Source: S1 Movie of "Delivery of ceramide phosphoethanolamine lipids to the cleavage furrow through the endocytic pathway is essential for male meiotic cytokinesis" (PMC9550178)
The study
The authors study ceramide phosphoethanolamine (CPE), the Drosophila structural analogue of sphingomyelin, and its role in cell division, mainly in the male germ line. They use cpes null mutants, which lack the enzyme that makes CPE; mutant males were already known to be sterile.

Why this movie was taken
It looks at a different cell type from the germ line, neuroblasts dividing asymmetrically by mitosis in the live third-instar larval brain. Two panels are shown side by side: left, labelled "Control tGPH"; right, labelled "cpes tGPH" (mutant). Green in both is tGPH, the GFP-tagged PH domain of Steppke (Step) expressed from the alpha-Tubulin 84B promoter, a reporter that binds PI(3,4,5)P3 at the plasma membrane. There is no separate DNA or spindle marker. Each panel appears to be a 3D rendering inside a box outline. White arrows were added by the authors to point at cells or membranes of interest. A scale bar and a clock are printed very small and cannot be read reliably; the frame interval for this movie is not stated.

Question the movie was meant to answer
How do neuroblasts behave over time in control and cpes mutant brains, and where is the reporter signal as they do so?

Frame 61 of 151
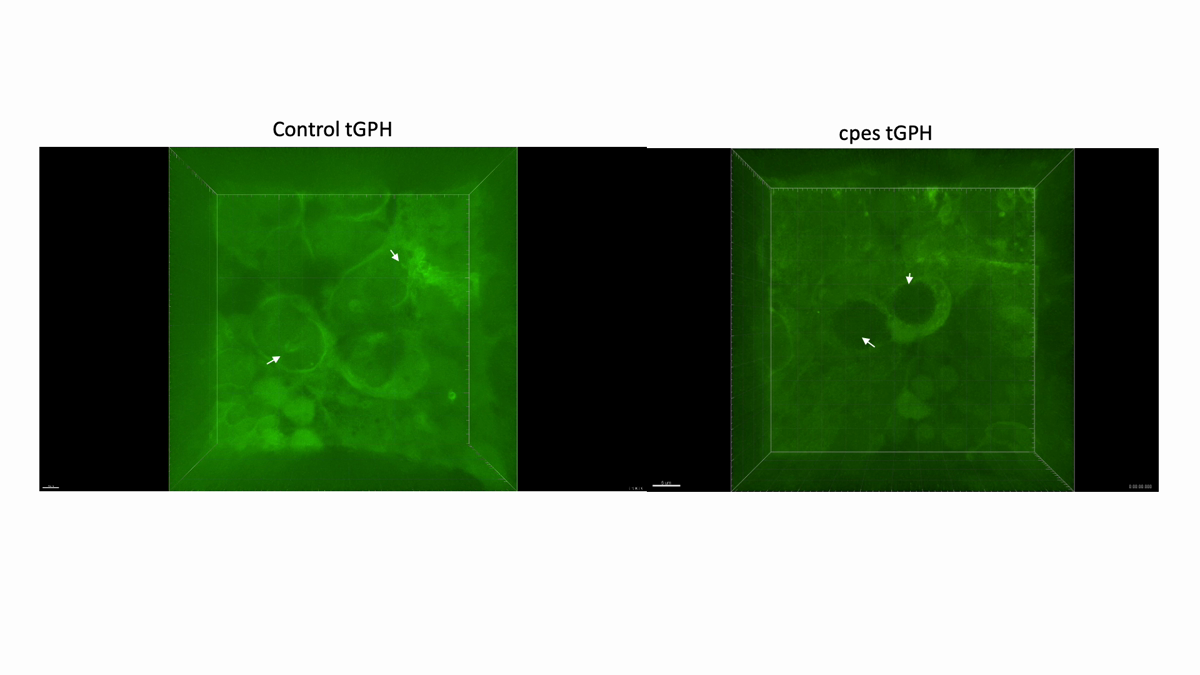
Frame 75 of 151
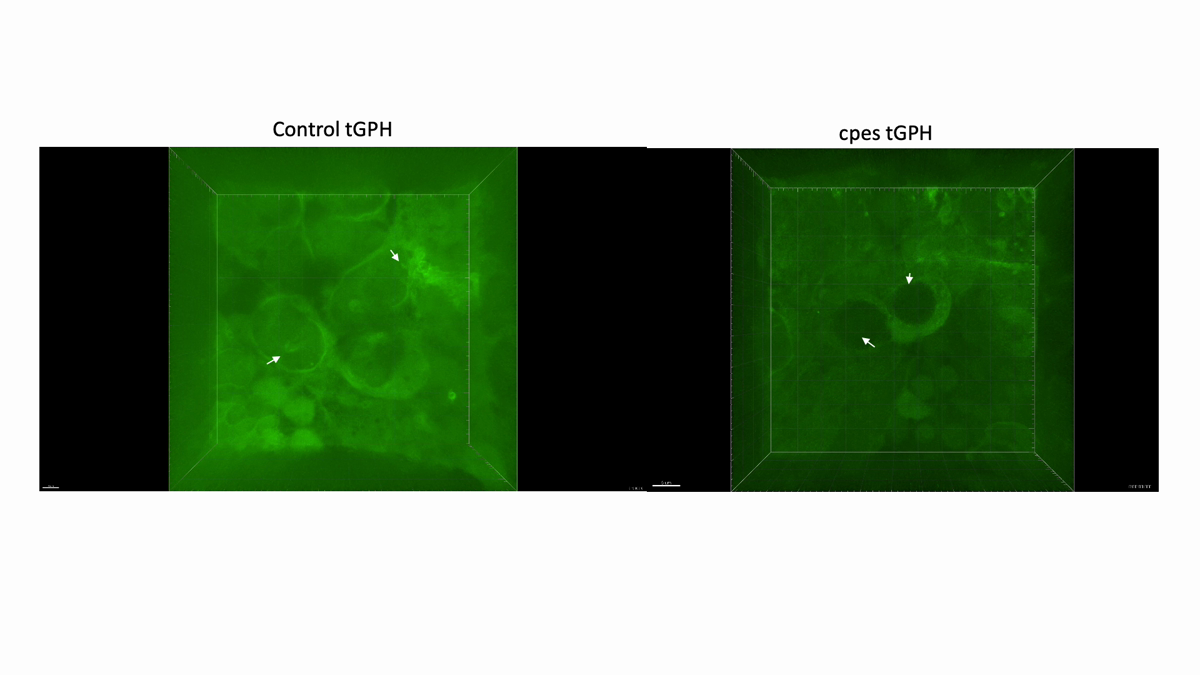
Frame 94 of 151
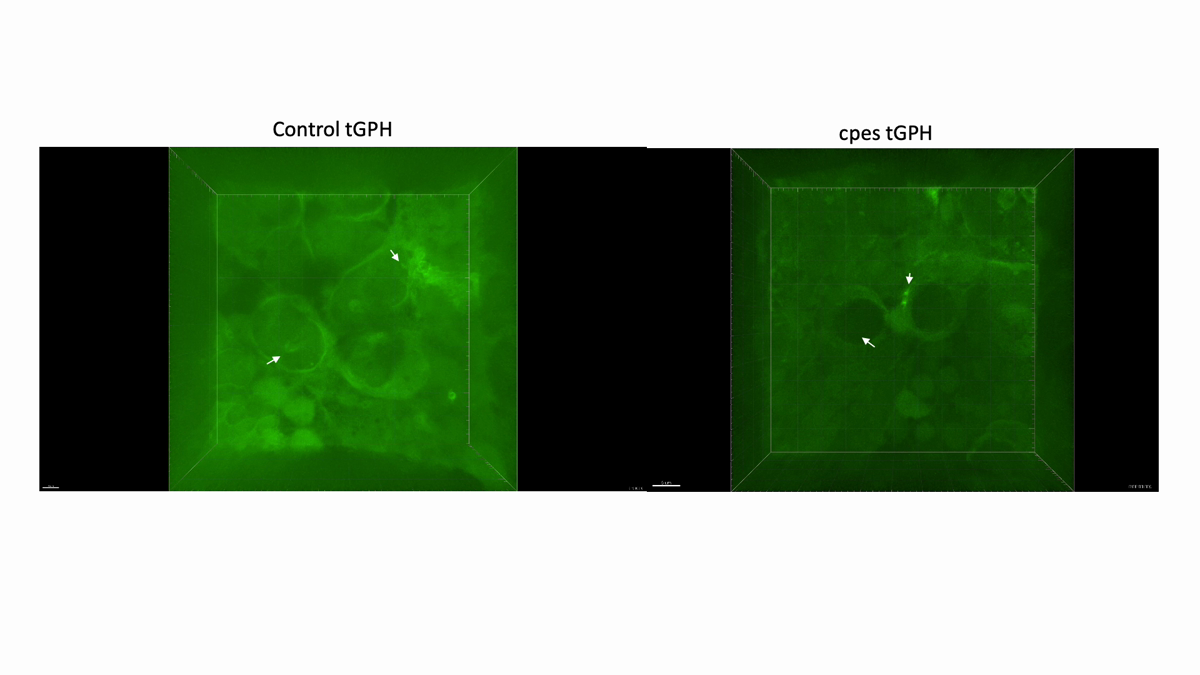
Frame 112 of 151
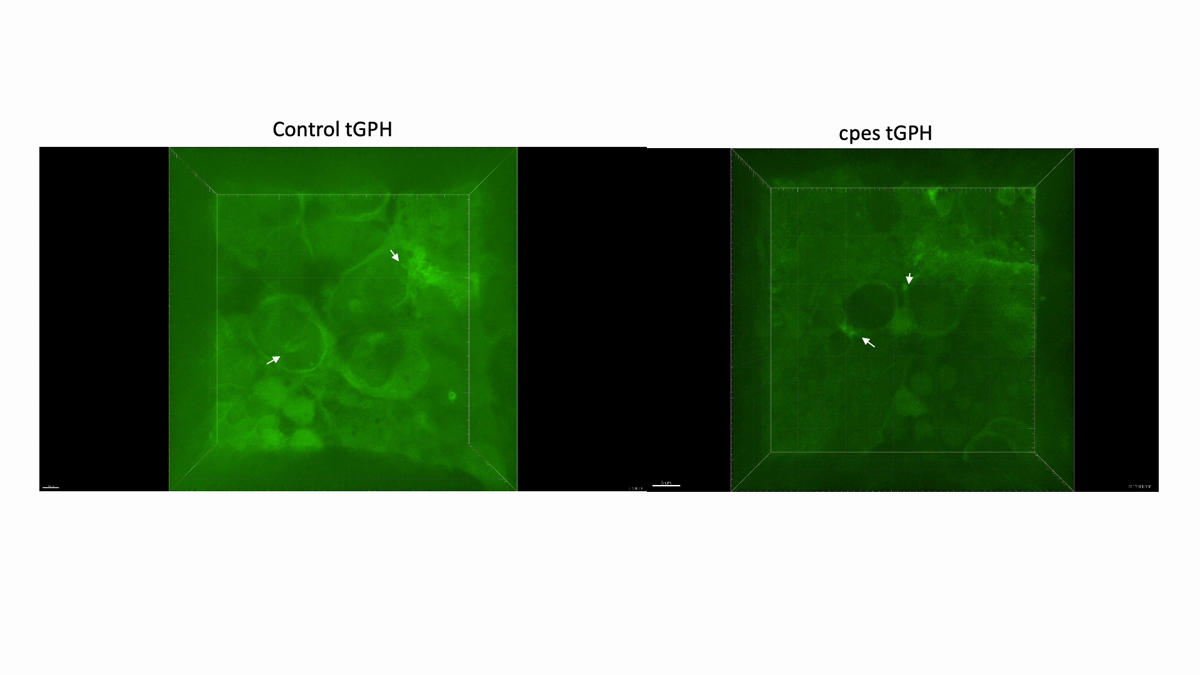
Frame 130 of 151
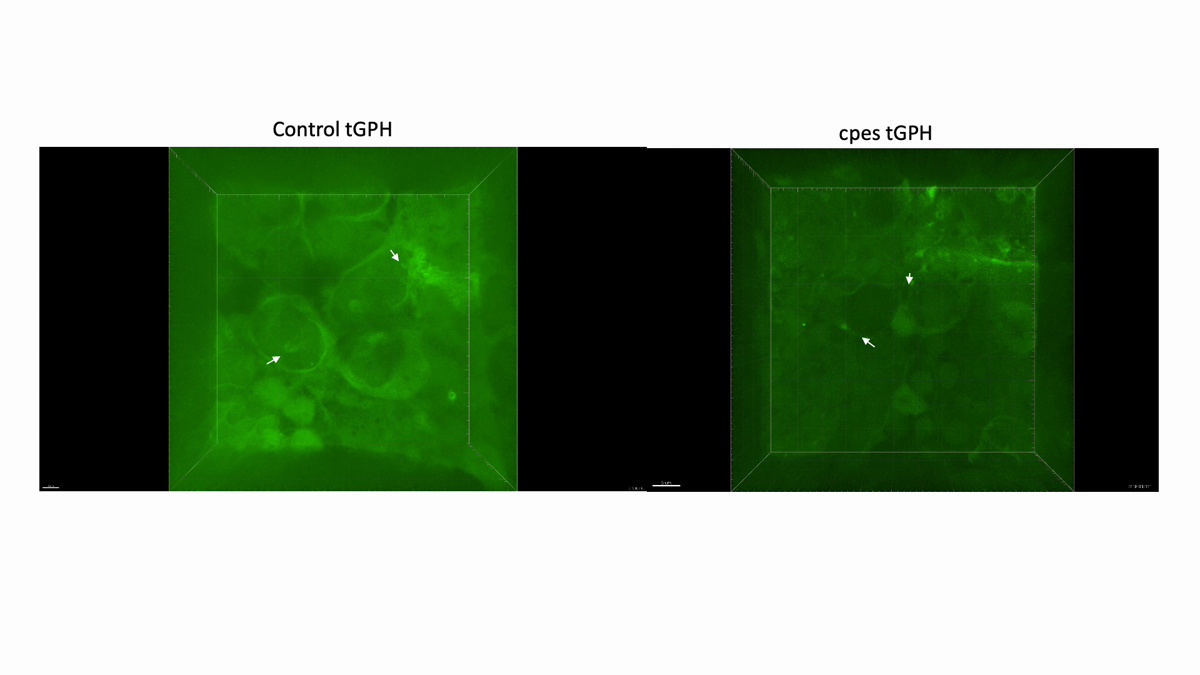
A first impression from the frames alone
TGPH concentrates at the closing furrow without CPE, but only after elongation and bud formation. Seen: the upper cpes cell elongates around frame 82 and has a bud by about frame 85, before bright spots flank its neck (89-94). The lower cell elongates and buds around 101-105, has only weak neck signal at 105, and is bright by 109. Both pairs of spots then converge and merge. Inference: the reporter's lipid, or the membrane carrying it, arrives as ingression proceeds rather than marking the site in advance. This suggests a role in supplying membrane or maturing the furrow more than in positioning it. It also shows that this step does not need CPE in these two cells, unlike what the study reports for the male germ line. Bunched membrane or a furrow entering the plane late could produce the same delay.

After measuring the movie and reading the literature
Lipid reporter brightens at mutant neuroblast necks
In two of two fly brain stem cells lacking the lipid CPE, a membrane-lipid reporter becomes bright at the pinching neck and the two spots merge, but the movie is too coarse and lacks the membrane marker needed to show that the lipid itself arrives late or what it does there.

The deciding tests cannot be run on this movie. Without a neutral membrane marker, full z-stacks or a stated interval, it cannot show that a lipid arrives late, and nothing in it tests function.

What is seen is real. In 2 of 2 cpes neuroblasts, tGPH becomes bright on both sides of the neck, and the spots converge and merge. In the upper cell the flanks rise from 72-88 to about 138 at frame 89 and 149-172 by 92-95; in the lower cell the left flank rises from 75 at 98 to 129 at 107. Signal above the brightest neighbouring structure is zero through 86 and 101 respectively, then strong by 89 and 107, while sham boxes on each cell's own rim stay at zero.

The order is softer than stated. The mutant panel holds one new image per three frames, so the delay from visible neck to bright spots is one image in each cell. Strong signal follows bud formation in 2 of 2 cells, but weak signal climbs during elongation and neck formation, so 'only after' fails. The single analysable control cell does not show the lag: midline signal first appears in the image where division becomes visible (frame 40), although it surpasses that cell's rim only from 46. A second arrowed control cell could not be read.

The best reading is ordinary gathering of reporter-bearing membrane at the furrow and midbody. Neuroblast membrane is known to move towards the emerging furrow (PMC8174105). Pure ring geometry is not enough: upper-cell excess grows 2.8-fold as its spots approach. The lower cell runs the other way, falling from 1131 to 751 as its spots approach, so no simple law links brightness to ring width. Whether PI(3,4,5)P3, extra membrane or neighbouring sheath supplies the signal is untested, and the probe is imperfect (PMC4640550). Timing alone cannot favour membrane supply over positioning.

The comparison with the germ line needs correcting. The paper reports tGPH furrow enrichment unchanged in cpes spermatocytes (Fig 4G-H), and S9 shows rings there while furrows are still wide (by eye). What fails in the germ line is completion of cytokinesis, and the authors already cite this movie for normal neuroblast cytokinesis. The S1 caption itself reports furrow enrichment. Fig 2, beside that text, shows no neuroblasts. The nearest paper is therefore the source itself; only the bud-before-bright order in two cells is left, at one-image resolution and with the control against it.

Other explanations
(These may combine with the main reading, so they do not sum to 1.) 
(1) True PI(3,4,5)P3 enrichment following ingression: about 25%. For: spots exceed rims and neighbours. Against: no membrane marker; control has no lag at first appearance (0 of 1); for full-length Steppke in embryos, residues for Arf-GTP rather than PIP3 binding drive furrow localisation, and tGPH itself localises weakly (PMC4640550). 
(2) Furrow entering the rendered plane late: about 15%. For: section-like view, lower cell shifts between images. Against: orderly two-flank convergence in 2 of 2 cells. 
(3) Reporter marks the site before the cortex deforms: about 7%. For: rings on wide furrows in S9; weak upper-cell rise at 83. Against: no signal at the lower-cell site through 98; control beads at 37 not above variation. 
(4) Display gain, bleaching or repeated frames creating the rise: under 3%. Sham regions are zero throughout and static tissue is flat; the brightness step at 75 precedes the window.
Membrane supply or furrow maturation versus positioning: cannot be told from timing; an inert late marker would look the same.

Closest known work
Nearest, opened: PMC9550178, the source paper: same movie, same furrow enrichment, same conclusion that neuroblasts divide without CPE. What is left as new is only the order of bud and bright signal in 2 cells, at one-image resolution. 
PMC4640550 (passages opened): Steppke PH domain/tGPH in embryo furrows; no CPE, no neuroblasts. 
PMC8174105 (passages opened): neuroblast membrane domains move to the emerging furrow; different markers. 
PMC5680339 (passages opened): in neuroblasts F-actin accumulates about 60-120 s before ingression and myosin enriches at the future furrow; no lipid reporter in passages read. 
PMC3758542 (passages opened): Syndapin at neuroblast furrows, with PI(4,5)P2 in cultured cells. 
PMC5828666 (passages opened): Vib-Venus slightly enriched at the neuroblast telophase furrow. 
PMC6726632 (abstract only): PI(4,5)P2 at mammalian furrows. 
No paper found in these searches plots tGPH through neuroblast cytokinesis.

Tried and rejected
Clock enlarged, not legible. First cpes segmentation failed on threshold; redone relative to interior brightness, still threshold-sensitive for the lower cell (aspect 1.13 or 1.91 at 104), so not relied on there. Control angular profiles include the author's arrow (247 values), dropped. Lower-cell right-flank box touches an arrow tip; left flank used instead, and the a check box avoids it. The second arrowed control cell showed no interpretable division, so the control count is 1. Green channel of S8/S9 contains Feo-mCherry overlay; no ratios taken.

